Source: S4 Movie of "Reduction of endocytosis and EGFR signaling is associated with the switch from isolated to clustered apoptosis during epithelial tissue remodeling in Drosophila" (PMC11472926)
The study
During metamorphosis, the larval epidermal cells (LECs) of the Drosophila abdomen die and are replaced by adult precursor cells. The authors film LECs in living pupae and study EGFR/ERK signalling during this process. In some experiments they use OptoDRONC, a light-activated tool that triggers caspases, switched on with a 488 nm laser.

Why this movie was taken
It is the control for the OptoDRONC experiment. These early-phase LECs do not carry OptoDRONC but receive the 488 nm laser; a cyan ellipse marks the exposed spot. Left panel: merge; right panel: miniCic::mScarlet alone. Green is a far-red nuclear marker (mIRFP/mIFP) in LECs, driven by pnr-GAL4. Magenta is miniCic::mScarlet, an ERK activity reporter: it sits in the nucleus when ERK activity is low and moves to the cytoplasm when it is high. Confocal images were taken every 5 min; the printed clock (h:min, relative to exposure) runs from 5 min before to 2 h 25 min after. The protocol is three exposures of 15 s, 5 min apart. Scale bar 25 µm.

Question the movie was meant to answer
What do the LECs and their ERK reporter signal do after 488 nm light when OptoDRONC is absent?

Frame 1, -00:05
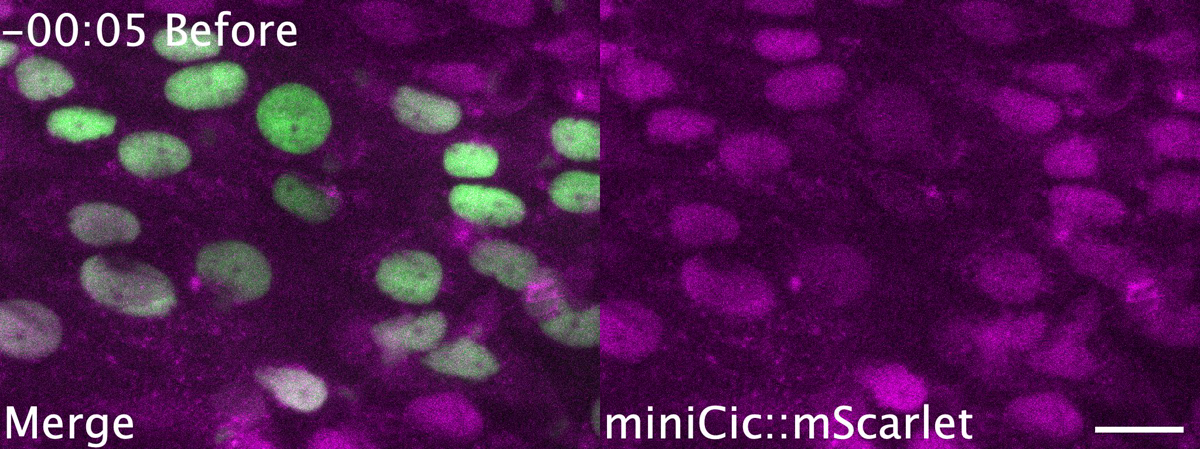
The larval epidermal cells (LECs) form a single-layered sheet over the pupal abdomen. They are large polyploid cells that grew by endoreduplication without dividing (PMC2672598), which explains widely spaced nuclei, most of them roughly 16-24 µm long. During metamorphosis caspases are activated before LECs are extruded basally and engulfed by hemocytes, while adult precursors replace them (PMC13615693). EGFR/ERK signalling generally favours survival, and in another epithelium a dying cell can raise ERK activity in its neighbours (PMC11308913). ERK phosphorylates Cic and drives it out of the nucleus, so miniCic location reports activity cell by cell. OptoDRONC would let light start caspase activation. These cells lack it, so the experiment asks whether 488 nm light alone harms LECs or alters ERK.

Before exposure, the layer looks intact and early-phase: the nuclei carrying the far-red marker are mostly smooth and rounded or oval, some are notched, and none is fragmented. In most of them miniCic is concentrated in the nucleus, about 1.7-2.7 times the surrounding level, indicating low ERK activity. The tissue is not uniform, however. A large round nucleus and two neighbours nearer the middle hold less miniCic (about 1.2-1.5 times), probably because ERK is already higher there, although weaker reporter expression could look similar. The smallest of the three looks kidney-shaped, with a small miniCic-channel body overlying its dented end. Nuclei with miniCic but no far-red marker probably lie outside the pnr domain or express the driver weakly. This pre-existing variation is the baseline for judging any light effect.

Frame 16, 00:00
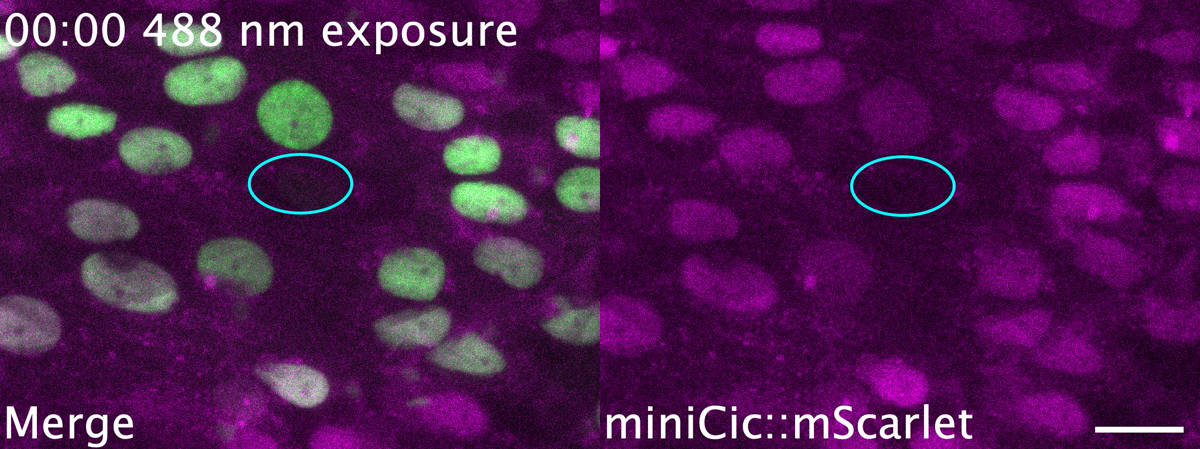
The light is aimed at one LEC, which happens to be one of the cells that already held less nuclear miniCic. Its far-red nucleus, dim but clear five minutes ago, has lost almost 90% of its signal inside the ellipse. Its nuclear miniCic falls at the same moment, by about a third, from slightly above its surroundings to slightly below them. Taken alone, that second change could be read as ERK driving the reporter out, but ERK would not erase the far-red marker. Both losses are confined to the lit region, and the large round nucleus just outside the ellipse loses neither marker, so the 488 nm light probably bleached both fluorophores; a focus shift is less likely. A simultaneous ERK rise in the target cannot be excluded. Apoptosis is an unlikely cause, since no shrunken or fragmented nucleus is left behind.

The surrounding LECs show no clear response. Their nuclei keep their shape and spacing, and miniCic remains nuclear where it was nuclear before, so ERK stays low in most of them. Away from the target, a bright striped miniCic-channel patch beside the nuclei has disappeared, probably a mobile cell such as a hemocyte passing beneath the epidermis.

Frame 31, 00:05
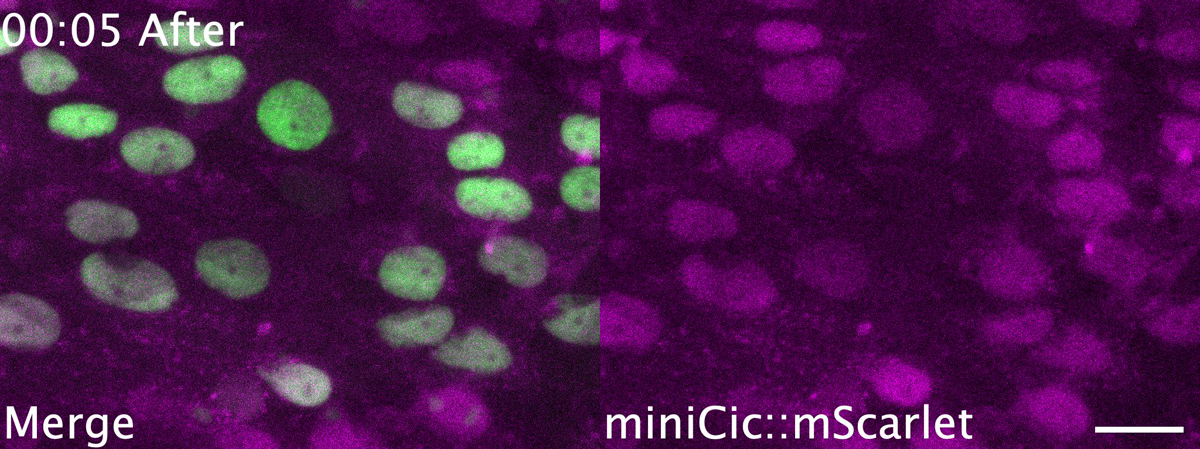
Five minutes after the first exposure, the LECs show neither a death response nor an ERK wave. The targeted cell appears to keep a faint, full-sized nucleus at the exposed site, about 19 by 11 µm, with no sign of condensation or fragmentation. This weakens any idea that the cell was lost and fits bleaching of its far-red marker. Its nuclear miniCic is now about level with the surrounding cytoplasm, as expected if the nuclear reporter was bleached too, so ERK cannot be read in it at this point.

The neighbours keep smooth, intact nuclei at the same spacing, so the sheet is not visibly contracting toward the target as it might around an extruding cell. MiniCic stays nuclear where it was before and unchanged in the large round nucleus beside the target, so no ERK pulse has reached the adjacent cells at this point. Small bright miniCic-channel spots have changed position between nuclei; they are probably vesicles, debris or parts of mobile cells rather than reporter leaving LEC nuclei.

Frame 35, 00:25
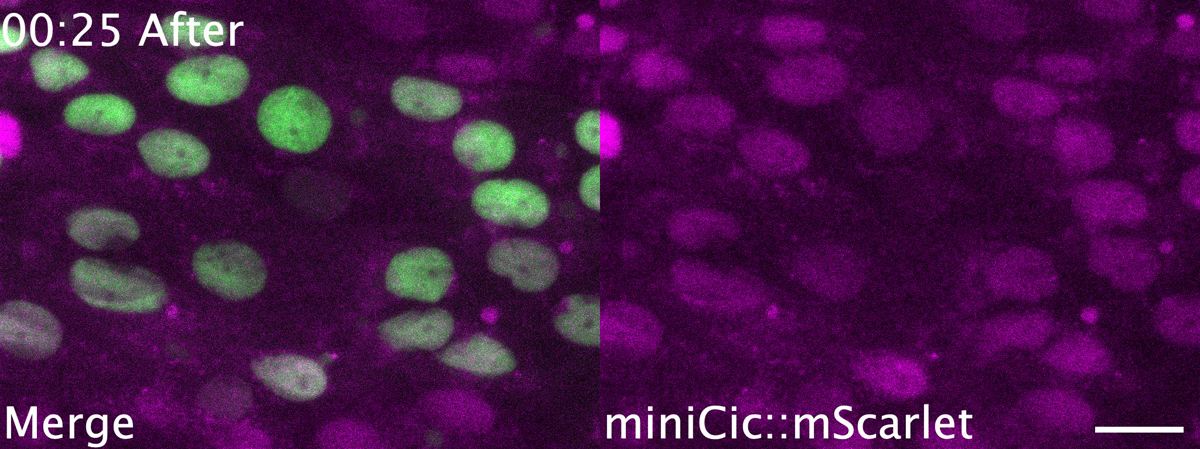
The targeted LEC survives the full light protocol: three exposures 5 min apart should now be over, and its nucleus is still full-sized with a smooth outline. Its far-red marker is faint but has risen by about a fifth since 00:05, while most surrounding nuclei have dimmed or held steady. That argues further against nuclear breakdown and fits slow replacement of bleached marker. Its nuclear miniCic also returns: level with the surroundings until about 00:15, it now stands roughly 15% above them. Unbleached reporter re-entering from the rest of the cytoplasm would explain this, and implies that ERK is not strongly raised now. The end of a brief ERK pulse during the exposures would look similar.

The neighbouring LECs keep their arrangement, with no clearing of nuclear miniCic around the target, so there is no sign of an ERK pulse spreading from it. Nuclear miniCic dims by about 10% across the field together with the cytoplasm, which suggests bleaching rather than local signalling. One LEC nucleus away from the target becomes rounder over the 20 min, probably because it turns or the sheet shifts in depth; it does not condense. Bright bodies in the miniCic channel, including a large one newly arrived at the edge of the field, keep changing position, consistent with hemocytes or debris beneath the epidermis.

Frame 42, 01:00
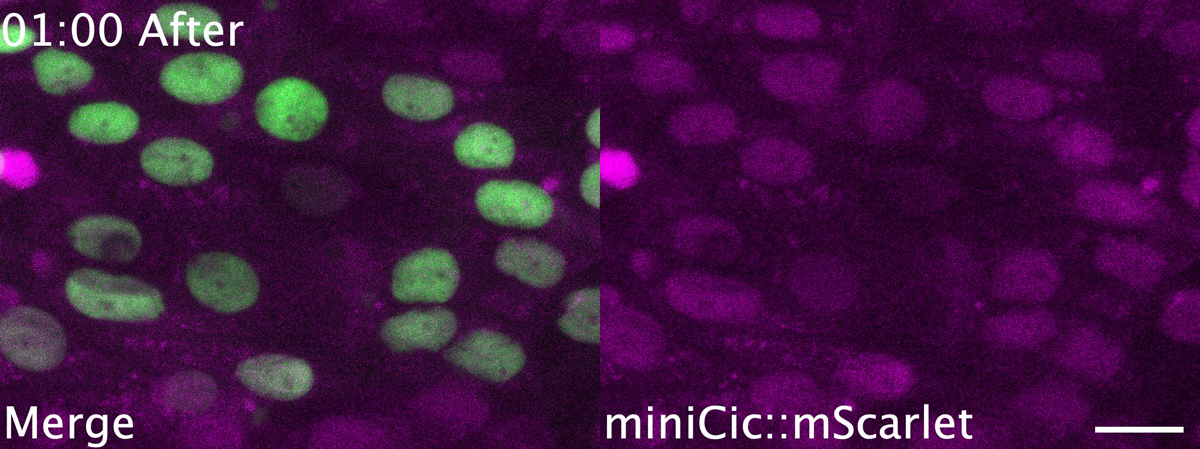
An hour after exposure, the targeted LEC is still in the sheet with a smooth, full-sized nucleus. In the companion OptoDRONC movie, LECs are condensing by 00:55-01:05, so the 488 nm light alone has probably not triggered caspase-driven death here. Its far-red marker keeps rising slowly, to about a fifth of its starting level, which favours newly made protein over a focus shift. Its nuclear miniCic has been about 1.2 times its surroundings since about 00:40, close to the starting contrast, so no lasting ERK rise is evident.

The neighbours do not close in on the target; nuclei on opposite sides of it have instead moved apart by several micrometres. MiniCic stays nuclear and dims gradually across the field, in cytoplasm as well as nuclei, so reporter bleaching from repeated imaging is likelier than a shared ERK rise.

Passing bodies dent nuclei briefly. The large round nucleus is notched at 00:30 where a faint far-red fragment presses on it and is smooth again by about 00:45; two nuclei further along are dented at 00:40 and 00:45 and recover too. One LEC nucleus left of the target turns its notch into a rounded hollow depleted of both markers, probably indented by a vacuole or neighbouring body. The large bright body lingers, perhaps a settled hemocyte.

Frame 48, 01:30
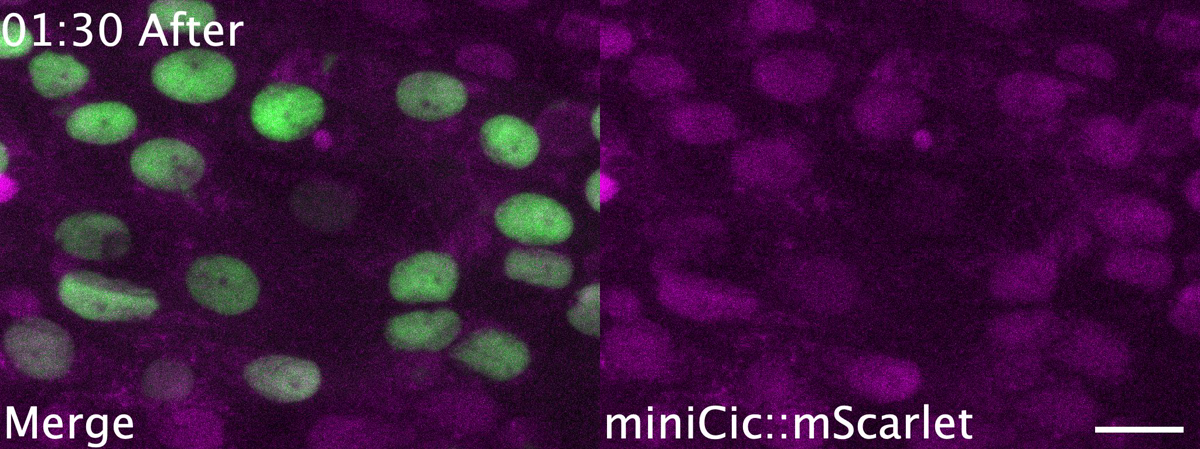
Ninety minutes after exposure, the targeted LEC keeps a full-sized, smooth nucleus whose far-red marker is still slowly regaining signal, now about a quarter of its starting level. MiniCic remains nuclear in the neighbours and, weakly, in the target itself, so neither light-induced death nor a spreading ERK response is visible. The surrounding LECs do not close in; several nuclei to the right of the target shift a further 5-8 µm away between 01:00 and 01:30, so the gap around it widens.

There is also busy traffic around the LECs, probably hemocytes patrolling beneath the epidermis. One small miniCic-channel body squeezes between two nuclei, then crosses past the target toward the large round nucleus, nearly 70 µm in 30 min. That directed run suggests a crawling cell, or debris carried inside one. The large bright body called settled earlier is now drifting out of the field.

The large round nucleus is dented again at 01:25 and oval by 01:30, as a vesicle-filled body appears against it. Such contact probably deforms the nucleus mechanically, and may explain other dents. None of these nuclei shrinks or fragments, so the shape changes do not look apoptotic.

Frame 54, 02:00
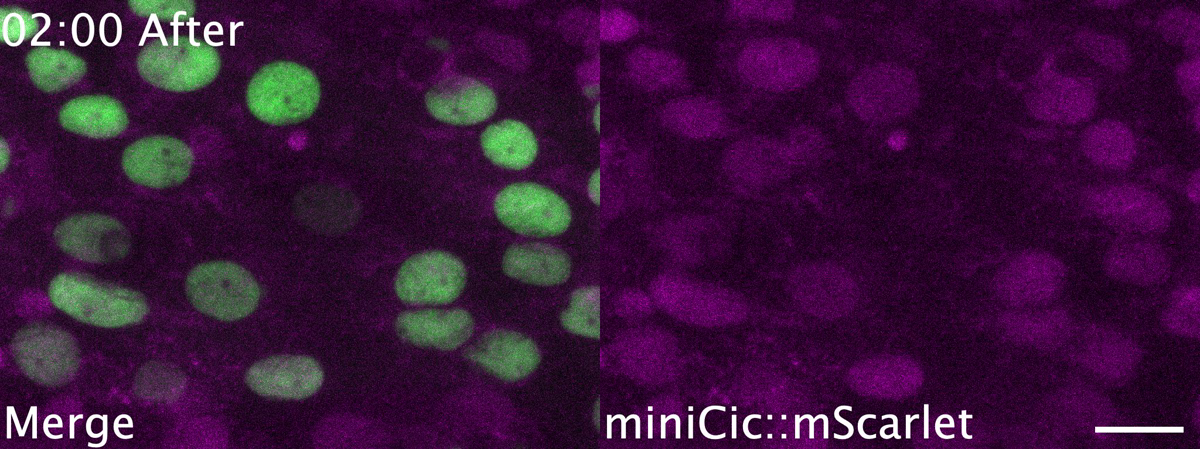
The targeted LEC is still in the sheet two hours after exposure, with a faint, full-sized, smooth nucleus. Its neighbours keep miniCic nuclear, so there is still no sign of death or of an ERK response spreading from the target. They do not keep their spacing: the large round nucleus now lies about 36 µm from the target, up from 29 µm at 01:30, and another LEC nucleus shifts about 9 µm outward.

Nuclear deformation again proves reversible. The large round nucleus regains its circular outline by about 01:50, after the vesicle-filled body moves off, and the grooved LEC nucleus smooths into an oval. The vesicle-filled body, or a similar one, next reaches another LEC, whose nucleus dims and flattens on the contact side. This supports mechanical indentation, probably by hemocytes.

The small miniCic-channel body passes the large round nucleus, then turns back and skirts its edge, so its directed run gives way to a more exploratory path. A faint far-red fragment drifts roughly 25 µm between LECs over 15 min, then is no longer visible; it may be debris from an LEC that died elsewhere, carried by a hemocyte, because no LEC here breaks up.

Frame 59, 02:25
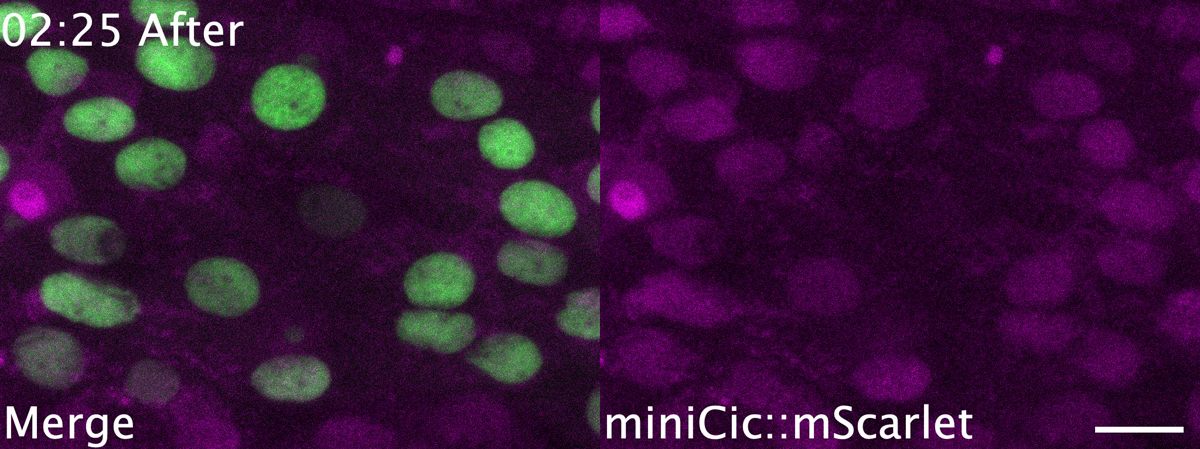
At the end of the movie the targeted LEC is still in the sheet, its nucleus full-sized and smooth 2 h 25 min after exposure. Its far-red marker has climbed to nearly double its 00:05 level, still only about 28% of the start, consistent with slow resynthesis in a living cell. Its neighbours stay spaced around it with miniCic nuclear. The light alone has caused no visible death or spreading ERK response. The target's own nuclear miniCic is about 1.1 times its surroundings, weaker than at 01:30, so a small late change in its ERK cannot be excluded.

A bright mobile cell appears by 02:05 where the large bright body left the field about 15 min earlier, so it is probably the same cell returning. Its nucleus is 10-12 µm long, smaller than LEC nuclei, and loaded with miniCic, suggesting low ERK; a fainter cytoplasmic veil spreads beside neighbouring LECs. The nucleus becomes more compact as the cell shifts back and forth. It may be a large hemocyte or another migratory cell with high reporter expression.

The flattened LEC nucleus regains its oval once the vesicle-filled body leaves, again supporting reversible indentation. The hollow in another nucleus persists, so a stable vacuole probably explains it better than passing contact. The small body wanders irregularly away past the large round nucleus.

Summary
Larval epidermal cells (LECs) form a sheet of large cells that is later dismantled by caspase-dependent death. miniCic reports ERK cell by cell: it is nuclear when ERK activity is low. At -00:05 most LECs had nuclear miniCic. The future target and the large round nucleus beside it held less, from higher ERK or weak expression.

At 00:00 the target lost almost 90% of its far-red signal and about a third of its nuclear miniCic, while the nucleus just outside the ellipse lost neither, so both markers were probably bleached. From 00:05 to 02:25 its nucleus stayed smooth and full-sized. Its far-red marker slowly rose to nearly double, and its nuclear miniCic returned to about its starting contrast by 00:40. Neighbouring miniCic stayed nuclear and dimmed across the field together with the cytoplasm, most likely through imaging bleaching.

The neighbours did not close in. Many nuclei on opposite sides of the target moved roughly 10-19 µm further apart, partly by 01:00 and largely between 01:00 and 02:00. Meanwhile mobile bodies, probably hemocytes or debris, moved among the LECs, and several nuclei were dented and recovered (00:30-00:45 and 01:25-02:25).

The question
Without OptoDRONC, the exposed LEC stays in the sheet for 2 h 25 min with an intact nucleus, and its neighbours show no wave of miniCic leaving their nuclei. The frames at 00:05, 01:00, 01:30 and 02:25, compared with -00:05, show this. In the companion OptoDRONC movie, by contrast, LECs are condensing by 00:55-01:05, and miniCic in several surviving nuclei falls close to the surrounding level within about 90 min.

The movie answers the survival and neighbour parts clearly for this cell, but the target's own ERK only partly. Bleaching hides its ERK during and just after the exposures; the return of nuclear miniCic from about 00:25 argues against a lasting rise. A pulse shorter than 5 min in the neighbours could be missed, as could a small change hidden by bleaching. One target cannot show how general the result is, and caspase activity was not measured directly.

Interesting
1. Nuclei separate around the target. The early sheet may be stretching, or nuclei may be shifting within their cells, sometimes as mobile bodies press on them. I am fairly sure of the drift and unsure of its cause; a link to light is only a guess. A membrane marker, with unexposed regions as controls, would separate these.

2. LEC nuclei deform and recover. The large round nucleus was notched at 00:30 beside a far-red fragment and again near 01:25-01:30 beside a vesicle-filled body, recovering each time, while another nucleus kept its hollow. Passing cells may press on compliant nuclei, and the lasting hollow may be a vacuole. Confidence is moderate for contact and low for cell identity. Labelled hemocytes, nuclear envelope and membranes imaged in 3D, plus hemocyte ablation, would test this.

3. The target's two markers return at different speeds. Nuclear miniCic regains its contrast within about 40 min, whereas the far-red marker reaches only about 28% of its starting level by 02:25. Import of unbleached miniCic from the cytoplasm, beside slow synthesis of the far-red marker, seems likely, with moderate confidence; the end of a brief ERK pulse could contribute to the miniCic return. Bleaching miniCic with a different laser, a second ERK reporter of another colour, and a translation reporter would distinguish them.

